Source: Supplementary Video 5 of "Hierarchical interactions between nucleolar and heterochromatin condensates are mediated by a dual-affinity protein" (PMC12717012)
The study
The authors use live imaging, genetics and simulations in Drosophila melanogaster embryos and cultured cells to study how two large nuclear condensates, the nucleolus and pericentromeric heterochromatin, come to be arranged relative to each other.

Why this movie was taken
It is one of a series following the two condensates through successive nuclear cycles of normal embryonic development (cycles 13 to 17); this one covers cycle 16, after the blastoderm stage, when divisions are no longer synchronous. Live embryos carry RFP-Fibrillarin (shown green), a nucleolar protein, and GFP-HP1a (shown magenta), which marks pericentromeric heterochromatin; the display colours do not match the fluorophore names. There is no mutation or drug treatment. It is a single panel, a close-up maximum intensity z projection from an Airyscan confocal microscope. The printed clock runs from 0 to 80 min; in the matching figure, time is counted from mitotic exit. The frame interval is not stated. Scale bar 1 µm.

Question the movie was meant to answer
How are the HP1a and Fibrillarin signals distributed in the nucleus, and relative to each other, over cycle 16, and does this change with time?

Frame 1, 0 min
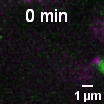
The system is the nucleus of a post-blastoderm embryonic cell, which must rebuild two large condensates after each division. The nucleolus assembles around rDNA repeats on the X and Y chromosomes as Pol I transcription resumes, and Fibrillarin, an rRNA methyltransferase, marks it. Pericentromeric heterochromatin forms where HP1a binds H3K9-methylated satellite repeats. Since the rDNA lies within that heterochromatin, the two bodies are tethered by the same chromosomes; the experiment asks how they become arranged as both reassemble and mature through cycle 16.

At mitotic exit, the cell of interest has neither condensate: Fibrillarin and HP1a are both at background level through the middle of the field. This fits other work showing that the nucleolus disassembles and most HP1a leaves chromatin in mitosis, though a nucleus lying outside the imaged volume would look the same. Faint, diffuse HP1a patches toward one side could be dispersed protein in this cell or its neighbours; I can't assign them yet.

A neighbour cut off by the field edge shows a bright Fibrillarin body with a compact HP1a focus against its side. That cell is probably in interphase, as expected when divisions are no longer synchronous, and its two condensates touch while remaining largely distinct.

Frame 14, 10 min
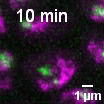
The daughter nucleus rebuilds its heterochromatin first and its nucleolus a few minutes later. By 2 min HP1a forms a faint arc, which brightens into a crescent by 4 min. The diffuse HP1a patch I couldn't assign at 0 min was probably the start of this arc. The crescent lies at one edge of a hazy, rounded nuclear interior. HP1a is presumably rebinding H3K9-methylated satellites, which gather at one side because the chromosomes keep their anaphase (Rabl) orientation, with centromeres leading; pericentromeric chromatin is known to lie at one pole of fly embryo nuclei (PMC8116211).

Fibrillarin first returns as a weak haze in that interior at 2–4 min. Small foci appear at about 6 min along the inner side of the crescent, and the haze weakens as they grow. By 8 min one has become a body nearly 1 µm across, with a smaller focus beside it; both persist at 10 min. This fits imported nucleolar protein condensing at rDNA as Pol I restarts, and the two foci could be separate rDNA arrays. HP1a now curves partway around the main body with a gap between them, whereas the small focus overlaps HP1a, perhaps only in projection. The arrangement is therefore still uneven and incomplete.

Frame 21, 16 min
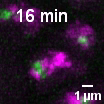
The nucleolus and heterochromatin come into contact, and each consolidates. By 12 min the small Fibrillarin focus abuts the main body, and by 14 min nearly all the Fibrillarin lies in one body with a small bud. The two nucleolar foci have probably coalesced, as liquid-like condensates can, although a projection cannot prove fusion.

The gap to HP1a closes over the same minutes. The nucleolus now sits between the large HP1a mass and the smaller HP1a patch on its opposite side, and at 16 min an elongated Fibrillarin body is still flanked by both. HP1a meanwhile draws in from an open crescent to a wedge, then brightens into a dense lump with a dimmer arm reaching the nucleolus. Satellite regions are probably clustering as HP1a accumulates, while the rDNA within that chromatin keeps the nucleolus attached. Nuclear rotation could account for some of the shape change. The signals overlap at the contact but stay largely distinct, and HP1a does not yet surround the nucleolus.

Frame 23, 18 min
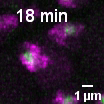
The heterochromatin now lies around most of the nucleolus instead of stretching away from it. At 16 min HP1a ran about 4 µm from a dense distal lump to the nucleolus; by 18 min it spans about 2.5 µm, in several lobes that border the Fibrillarin body on all but one side. The two HP1a masses that flanked the nucleolus now look continuous around its base. Satellite regions may be merging along the nucleolar surface, with the rDNA holding them close.

Rotation is the likelier cause, because an elongated assembly seen more end-on would also look shorter and more wrapped. The faint HP1a haze of the nuclear interior lay on the nucleolus's side of the HP1a mass through about 14 min, but now extends from the opposite side, beyond the heterochromatin. The nucleus has therefore probably turned. Neighbouring nuclei shift more than 1 µm in roughly the same direction, so the tissue is moving too. The stronger Fibrillarin–HP1a overlap probably reflects HP1a above or below the nucleolus in the projection, not mixing. The nucleolus looks paler only because of that overlap; its Fibrillarin signal stays within about 10% of the 16 min value. Later frames must show whether this partial surround persists.

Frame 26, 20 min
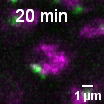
The nucleolus now sits at one end of the heterochromatin, so the partial surround seen at 18 min did not persist and was probably largely a product of viewing angle. HP1a now forms an open, lobed C about 3 µm across. The compact Fibrillarin body, with a small bud, touches only one tip of it, much like the 16 min layout.

Rotation of a linked pair explains a switch within 2 min more simply than HP1a unwrapping and reorganising. The hazy interior that projected beyond the heterochromatin at 18 min is no longer visible on that side, as expected if the nucleus turned again. The nucleus has shifted about 1.5 µm and its neighbours have moved too, though real rearrangement isn't excluded. The Fibrillarin body is more compact and brighter at its peak, but its total signal is nearly unchanged from 18 min, so the nucleolus has probably neither gained nor lost much protein.

The contact itself survives this movement, as expected if rDNA tethers the nucleolus to heterochromatin. A pale patch at the nucleolus's far end may be the smaller HP1a region that flanked it earlier. The hollow of the C lacks strong signal from either marker and is probably other chromatin or nucleoplasm.

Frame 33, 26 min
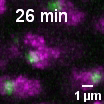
The nucleolus and heterochromatin stay attached side by side, and the nucleolus settles into one compact body. The bud seen at 20 min is no longer distinct in the elongated Fibrillarin body at 22 min, and by 24 min that body is rounded and about 1 µm across. The bud was probably absorbed, as surface tension in a liquid-like condensate would favour, though it could be hidden in projection.

HP1a keeps changing outline around this stable contact: a filled wedge at 22 min, a tapering mass at 24 min, then three granular lobes at 26 min, with the nucleolus in the notch between two of them. The satellite domains are therefore probably linked but not yet fused into one rounded body, although nuclear movement still contributes. The greater overlap at 26 min could be HP1a wrapping over the nucleolus or simply viewing angle. Several neighbours also carry one nucleolus at an end of their HP1a, so this lopsided arrangement isn't peculiar to this nucleus.

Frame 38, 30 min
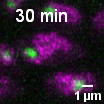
The nucleolus again goes from looking cradled by heterochromatin to sitting at its edge, repeating the switch seen between 18 and 20 min. At 28 min HP1a arms border the Fibrillarin body on most sides; by 30 min the body lies at one end of a broad HP1a mass about 3.5 µm across. Because this reverses within 2 min while neighbouring nuclei shift by more than 1 µm, rotation of a linked pair still explains it best, and the greater overlap at 26 min was probably viewing angle too.

The side view at 30 min shows that HP1a still does not enclose the nucleolus. A thin HP1a extension does run along its flank, and a pale patch at its far end recalls the one at 20 min, so a minor heterochromatin region probably sits there. The separate lobes now look like one granular mass, perhaps satellite domains merging, though they could simply overlap in projection.

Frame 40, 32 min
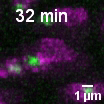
The nucleolus keeps its place at one end of the heterochromatin. Unlike the earlier switches at 18–20 and 28–30 min, this side-by-side layout survives 2 min in which the nucleus shifts by roughly 0.7 µm. The Fibrillarin body is now rounder and still about 1 µm across, as a compact condensate would be, though a changed viewing angle could also round its outline.

HP1a still spans about 3.5 µm but looks dimmer, by roughly a quarter, and more even, except for a brighter zone against the nucleolus. One neighbour's HP1a looks much dimmer while another's hardly changes, so general bleaching is unlikely. A local change in depth or orientation is still likelier than HP1a leaving the satellites, but the neighbours don't settle it. The brighter zone could be denser satellite chromatin near the rDNA, or simply more material stacked in the projection.

A small HP1a patch persists on the nucleolar flank, with a fainter one at the far end. Minor heterochromatin regions therefore probably border the nucleolus outside the main contact, without forming a continuous shell.

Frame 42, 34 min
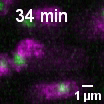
The nucleolus stays attached to one end of the heterochromatin while the nucleus moves about 1.3 µm, so the contact again outlasts a change of position. Neighbouring nuclei move the same way by about 1 to 2.4 µm, which suggests the tissue is shifting and cells are sliding unevenly.

HP1a now forms a compact, granular dome about 2.4 µm across, down from 3.5 µm, and it is brighter. Recovery within 2 min supports my reading that its dimness at 32 min was a depth effect. The satellite domains could have drawn together, but a mass seen more end-on would also look shorter and brighter. Similarly, the dimmer, elongated Fibrillarin body need not mean that the nucleolus lost protein.

The small HP1a patch persists on the nucleolar flank, now opposite the main mass, so the nucleolus sits between two heterochromatin regions, as at 16 min. That patch is therefore probably a real part of this nucleus, though HP1a still forms no continuous shell.

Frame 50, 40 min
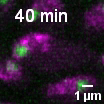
The heterochromatin now resolves into denser subdomains, while the nucleolus stays docked at one end. HP1a goes from an elongated mass at 36 min to dimmer lobes overlapping the Fibrillarin body at 38 min, then to a 3.3 µm arc at 40 min with two bright foci, one against the nucleolus, and a weaker lobe. These may be separate satellite blocks still joined by dimmer HP1a. The 38 min overlap reverses within 2 min, so it again fits rotation or depth rather than mixing.

A thin HP1a rim follows the outer side of the rounded, roughly 1 µm nucleolus at 36 and 40 min, where I previously saw only a patch. Heterochromatin may therefore be starting to extend around the nucleolus, although the rim is faint and blur could contribute.

Weak HP1a haze fills a region several micrometres long beyond the arc, probably the nucleoplasm and euchromatin. Both condensates would then lie at one nuclear pole, as Rabl orientation predicts.

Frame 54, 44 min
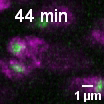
The heterochromatin now appears to extend around the nucleolus, supporting my tentative reading of the thin rim at 40 min. HP1a borders most of the Fibrillarin body at 42 min, and by 44 min it forms a nearly complete ring about 1.6 µm across around a 1 µm nucleolus, weakest on the side facing the neighbouring nucleus. Unlike the earlier surrounds, this one lasts across both time points while the nucleus moves. Satellite chromatin may be spreading along the nucleolar surface, though projection cannot show whether it closes above and below.

The main HP1a mass remains attached to one side of the ring, so the arrangement is still lopsided. The overlap at 42 min has largely resolved by 44 min into a Fibrillarin core and HP1a surround, which argues against lasting mixing. HP1a's two bright foci give way to a dimmer, broader mass with an arm ending in a small focus, through either rearrangement or a depth change. The adjacent nucleus's elongated nucleolus also now has HP1a on both sides, rather than mainly one.

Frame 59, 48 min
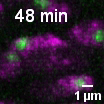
The nucleolus stays docked at one end of the heterochromatin, but the near-complete HP1a ring seen at 44 min does not hold. The assembly lengthens from about 3.5 to nearly 5 µm by 46 min and remains an elongated arc at 48 min. HP1a still borders the nucleolus at its base and as a faint, patchy outer rim. I therefore gave the 44 min ring too much weight as evidence of spreading: part of it was probably viewing angle, especially as the adjacent nucleus also goes from flanked to one-sided.

The densest HP1a now lies at the arc's far end, away from the nucleolus, so satellite blocks probably differ in HP1a density and stay linked without rounding up together. The arc seems to follow one edge of the hazy nuclear interior, perhaps along the envelope. A weak HP1a focus within that haze could be a separate chromosomal site.

The Fibrillarin body elongates at 46 min and looks compact again at 48 min, through deformation or rotation.

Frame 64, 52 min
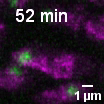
The nucleolus and heterochromatin stay linked through another large change of view. At 50 min HP1a covers the nucleolus's outer side and base like a hood, while Fibrillarin looks elongated and partly overlaps it. By 52 min the nucleolus is a compact body of about 1 µm at the end of a narrow HP1a band, with only a faint outer rim. The adjacent nucleolus moves about 1 µm the same way, so tissue movement with rotation again explains more than HP1a unwrapping.

The dense distal HP1a focus persists at 50 min, then gives way to a dimmer, granular lobe about 2 µm across with a darker centre. Loosely packed satellite domains seen face-on could produce this, though another nucleus may overlap.

Weak HP1a in the nuclear interior shows as two foci at 50 min, at the same direction from the nucleolus as the focus at 48 min, supporting real chromosomal sites. They lie across the nucleus from the arc, so they might be telomeres, which bind HP1a in other work, or an outlying satellite block. I can't identify them at 52 min, when one edge of the granular lobe lies at about the same offset from the nucleolus and may include them.

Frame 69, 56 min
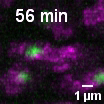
The nucleolus now lies between two heterochromatin regions rather than at the end of one, while staying in contact with the main mass. The faint outer HP1a rim of 52 min becomes a curved band by 54 min and a patch extending more than 1 µm beyond the nucleolus at 56 min. It probably includes the minor region seen at 16 and 34 min, newly exposed by rotation, though HP1a could be accumulating there or a neighbour could overlap. A bright HP1a focus also appears at the nucleolar base, perhaps satellite chromatin near the rDNA.

The granular lobe with a dark centre resolves into bright bars at 54 min, one of which stands apart from the main mass by 56 min. Separate satellite blocks fit this better than one rounded condensate. The detached bar lies about 3 µm from the nucleolus, in the same direction as the interior foci of 48–50 min, and more HP1a signal joins it to the main mass than to the next nucleus. It is therefore probably part of this nucleus, though overlap by a neighbour isn't excluded.

The Fibrillarin body goes from tall to broad, about 1.4 µm across, through deformation or rotation. Neighbouring nucleoli shift about 1–3 µm, so the tissue is still moving.

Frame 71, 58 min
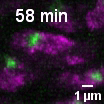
The nucleolus stays between two heterochromatin regions as the nucleus moves about 1 µm, so this layout, unlike several earlier ones, outlasts a change of position. HP1a beyond the nucleolus's outer side is dimmer and more diffuse, but seems faintly continuous around it. That fits a partial surround, though the asymmetry remains: most HP1a still lies on one side.

The main HP1a mass goes from a narrow, lobed band to a filled, granular wedge about 3 µm long, keeping its dense distal zone. The satellite domains may be packing together, but rotation could equally bring them into one projection. The basal HP1a focus also persists, dimmer, supporting a real satellite site near the nucleolus. Fibrillarin changes from broad to narrow within 2 min while its total signal holds, which favours a reoriented, flattened body over growth or loss.

The detached HP1a bar now lies about 4 µm from the nucleolus, up from about 3 µm, but in the same direction as at 56 min. It could be a satellite block on the far side of this nucleus that rotation has swung outward. Its separation from the main mass leaves membership of another nucleus possible, but the constant direction makes that less likely.

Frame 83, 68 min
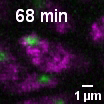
The heterochromatin probably forms a curved, lobed sheet under one side of the nuclear envelope, with the nucleolus attached near its edge. HP1a is a cap at 60 min and a narrow arc about 4.5 µm long at 64 min, but broad and patchy at 62, 66 and 68 min. One sheet seen alternately edge-on and face-on explains these reversals better than repeated remodelling, although real deformation may contribute. The 60 and 64 min views place Fibrillarin on the nucleoplasmic side of HP1a.

By 68 min HP1a spans about 4.5 µm in several lobes with dim gaps, so the satellite domains still have not rounded into one body. The single nucleolus keeps its contact, with HP1a at its base and flank but no lasting shell.

The detached HP1a bar lies across the hazy interior from the main mass at 60 and 64 min. Haze fills the space between the two, whereas a darker gap separates the bar from the next nucleus. This strengthens the reading that the bar is a distal heterochromatin site in this nucleus.

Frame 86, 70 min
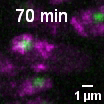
The heterochromatin now lies as separate masses, with one wrapping most of the nucleolus. HP1a forms a C about 1.9 µm across around the Fibrillarin body's outer side and both flanks, open toward a second lobed mass only a few tenths of a micrometre away. At 68 min HP1a lay mainly at the base, so this could be satellite chromatin spreading over the nucleolus, but earlier surrounds reversed within minutes. The adjacent nucleolus also shifts about 0.5 µm the same way and its nucleus again has HP1a on both sides, which favours reorientation. The nucleolus looks paler because HP1a overlaps it in the projection; its Fibrillarin signal is as strong as at 68 min, so it has not lost protein.

The broad HP1a lobe of 68 min is gone, leaving only interior haze. It may have left the imaged volume or belonged to another nucleus, so the 4.5 µm span I gave one sheet is less secure. A compact HP1a focus about 2 µm from both masses lies within about half a micrometre of where the detached bar sat at 66 min, relative to the nucleolus. It is probably the same satellite site seen from another angle.

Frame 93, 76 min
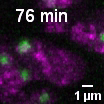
The heterochromatin opens into a broad, lobed network and then becomes more diffuse on its far side, while the nucleolus stays compact. The HP1a C of 70 min shrinks by 72 min to a small patch and thin rim around a bright, two-lobed Fibrillarin body, so that surround was also transient. An HP1a strand now runs from the nucleolus to a bright end where the isolated focus lay, which suggests the focus was part of this nucleus.

By 74 min, HP1a forms a loop about 3 µm across, perhaps linked satellite domains seen face-on. By 76 min only its bar nearest the nucleolus is dense; the rest is haze with a weak focus at the far edge. HP1a may be leaving chromatin before mitosis, but the intact nucleolus, about 1 µm across, offers no support, and depth could explain it.

A narrow gap separates bar and nucleolus, with weak HP1a between. HP1a overlapping Fibrillarin probably lies above or below it, so some contact persists.

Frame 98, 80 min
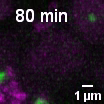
The nucleus takes apart both condensates, probably as the cell enters mitosis. At 78 min HP1a is spread almost evenly through a rounded, sharply bounded area about 5 µm across, with one weak remaining focus. Fibrillarin persists as a dim spot, well below its 76 min signal, and a weak Fibrillarin haze now fills the same area, as if the nucleolus is releasing protein into the nucleoplasm. By 80 min the Fibrillarin body is gone and the remaining HP1a is fainter, with blurred limits, perhaps because the nuclear envelope has become permeable. In mammalian cells, Aurora B phosphorylates histone H3 and HP1α, which frees HP1α from H3K9-methylated chromatin (PMC12528258), and CDK1 shuts down Pol I (PMC4449194); similar switches may act here, but nothing in the movie reports them.

Bright condensates in neighbouring cells argue against general bleaching or defocus, though the tissue shifts and this cell could have moved in depth. Another neighbour now shows diffuse HP1a around a small, dim Fibrillarin body, much like this cell at 78 min.

The HP1a haze at 76 min was therefore probably early mitotic release, which I discounted because the nucleolus was intact: heterochromatin seems to disperse first. The cell now resembles its 0 min state, supporting a mitotic reading of that frame.

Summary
The nucleus rebuilds two condensates after mitosis, keeps them attached through interphase, then dismantles both. The nucleolus, marked by Fibrillarin, normally forms at rDNA embedded in pericentromeric heterochromatin, so a chromosomal tether probably links them.

Neither condensate is evident at 0 min. HP1a forms an arc at 2–4 min, probably satellite chromatin gathered at one nuclear pole, while Fibrillarin is only a weak nuclear haze; Fibrillarin foci follow at about 6 min. By 14 min these foci have become nearly one body in contact with HP1a. From then until at least 70 min, a nucleolus about 1 µm across stays docked on heterochromatin that appears as a wedge, arc or lobed mass up to about 4.5 µm long. HP1a sometimes surrounds most of the nucleolus (18, 28, 42–44 and 70 min), but each surround reverses within minutes. Rotation probably explains much of this: between 14 and 18 min the hazy nuclear interior changes sides relative to the heterochromatin. HP1a becomes hazy at 76 min and nearly uniform by 78 min, when Fibrillarin is a dim spot in a weak haze; that spot is gone by 80 min, probably at mitotic entry.

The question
The movie answers this partly. HP1a and Fibrillarin mark distinct, touching territories: HP1a forms an extended, multilobed mass toward one side of the nucleus, and Fibrillarin a compact body usually near its end (26, 40 and 58 min). The distribution clearly changes at the start and end of the cycle, through assembly by about 14 min and dispersal at 76–80 min.

Between these, I see no steady progression toward enclosure. Weak HP1a borders about two-thirds of the nucleolar outline before 26 min and about nine-tenths from 26 to 72 min, but the early rise depends on the threshold and there is no trend afterwards. No dense shell lasts. In the cycle 15 movie of this series, a less mobile nucleus likewise keeps HP1a mainly on one side, with a smaller region beyond the nucleolus, so this lopsided layout is not just a product of one viewing angle. One projected, moving nucleus cannot separate rotation from remodelling, show whether overlap is mixing, or reveal HP1a above and below.

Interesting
1. Heterochromatin appears first and disperses first, leaving the nucleolus compact at 76 min and a dim spot at 78 min. The cycle 15 movie shows the same order at both ends, so I am fairly confident of it. In the cycle 14 movie, bright Fibrillarin foci instead precede the main rise in HP1a foci, so the order of assembly may switch as heterochromatin matures. Separate mitotic switches may control each body's dispersal. Volumetric imaging of many nuclei with a mitotic marker, plus CDK1 or Aurora B inhibition, would test it.

2. HP1a stays lobed and granular throughout interphase, with one block often standing apart across the nucleus (48–70 min), while the nucleolus generally returns to a compact shape. Satellite blocks may be held apart by chromosome or envelope attachments rather than fusing like droplets. I am confident of the lobes, not the cause. Satellite DNA probes with a lamina marker, or disrupted envelope tethering, would test it.

3. Two Fibrillarin foci become one by 14 min, perhaps as separate rDNA arrays coalesce. Confidence is low, because projection can hide separation. Live rDNA labelling in embryos of known sex, or in flies with a single rDNA array, would test it.

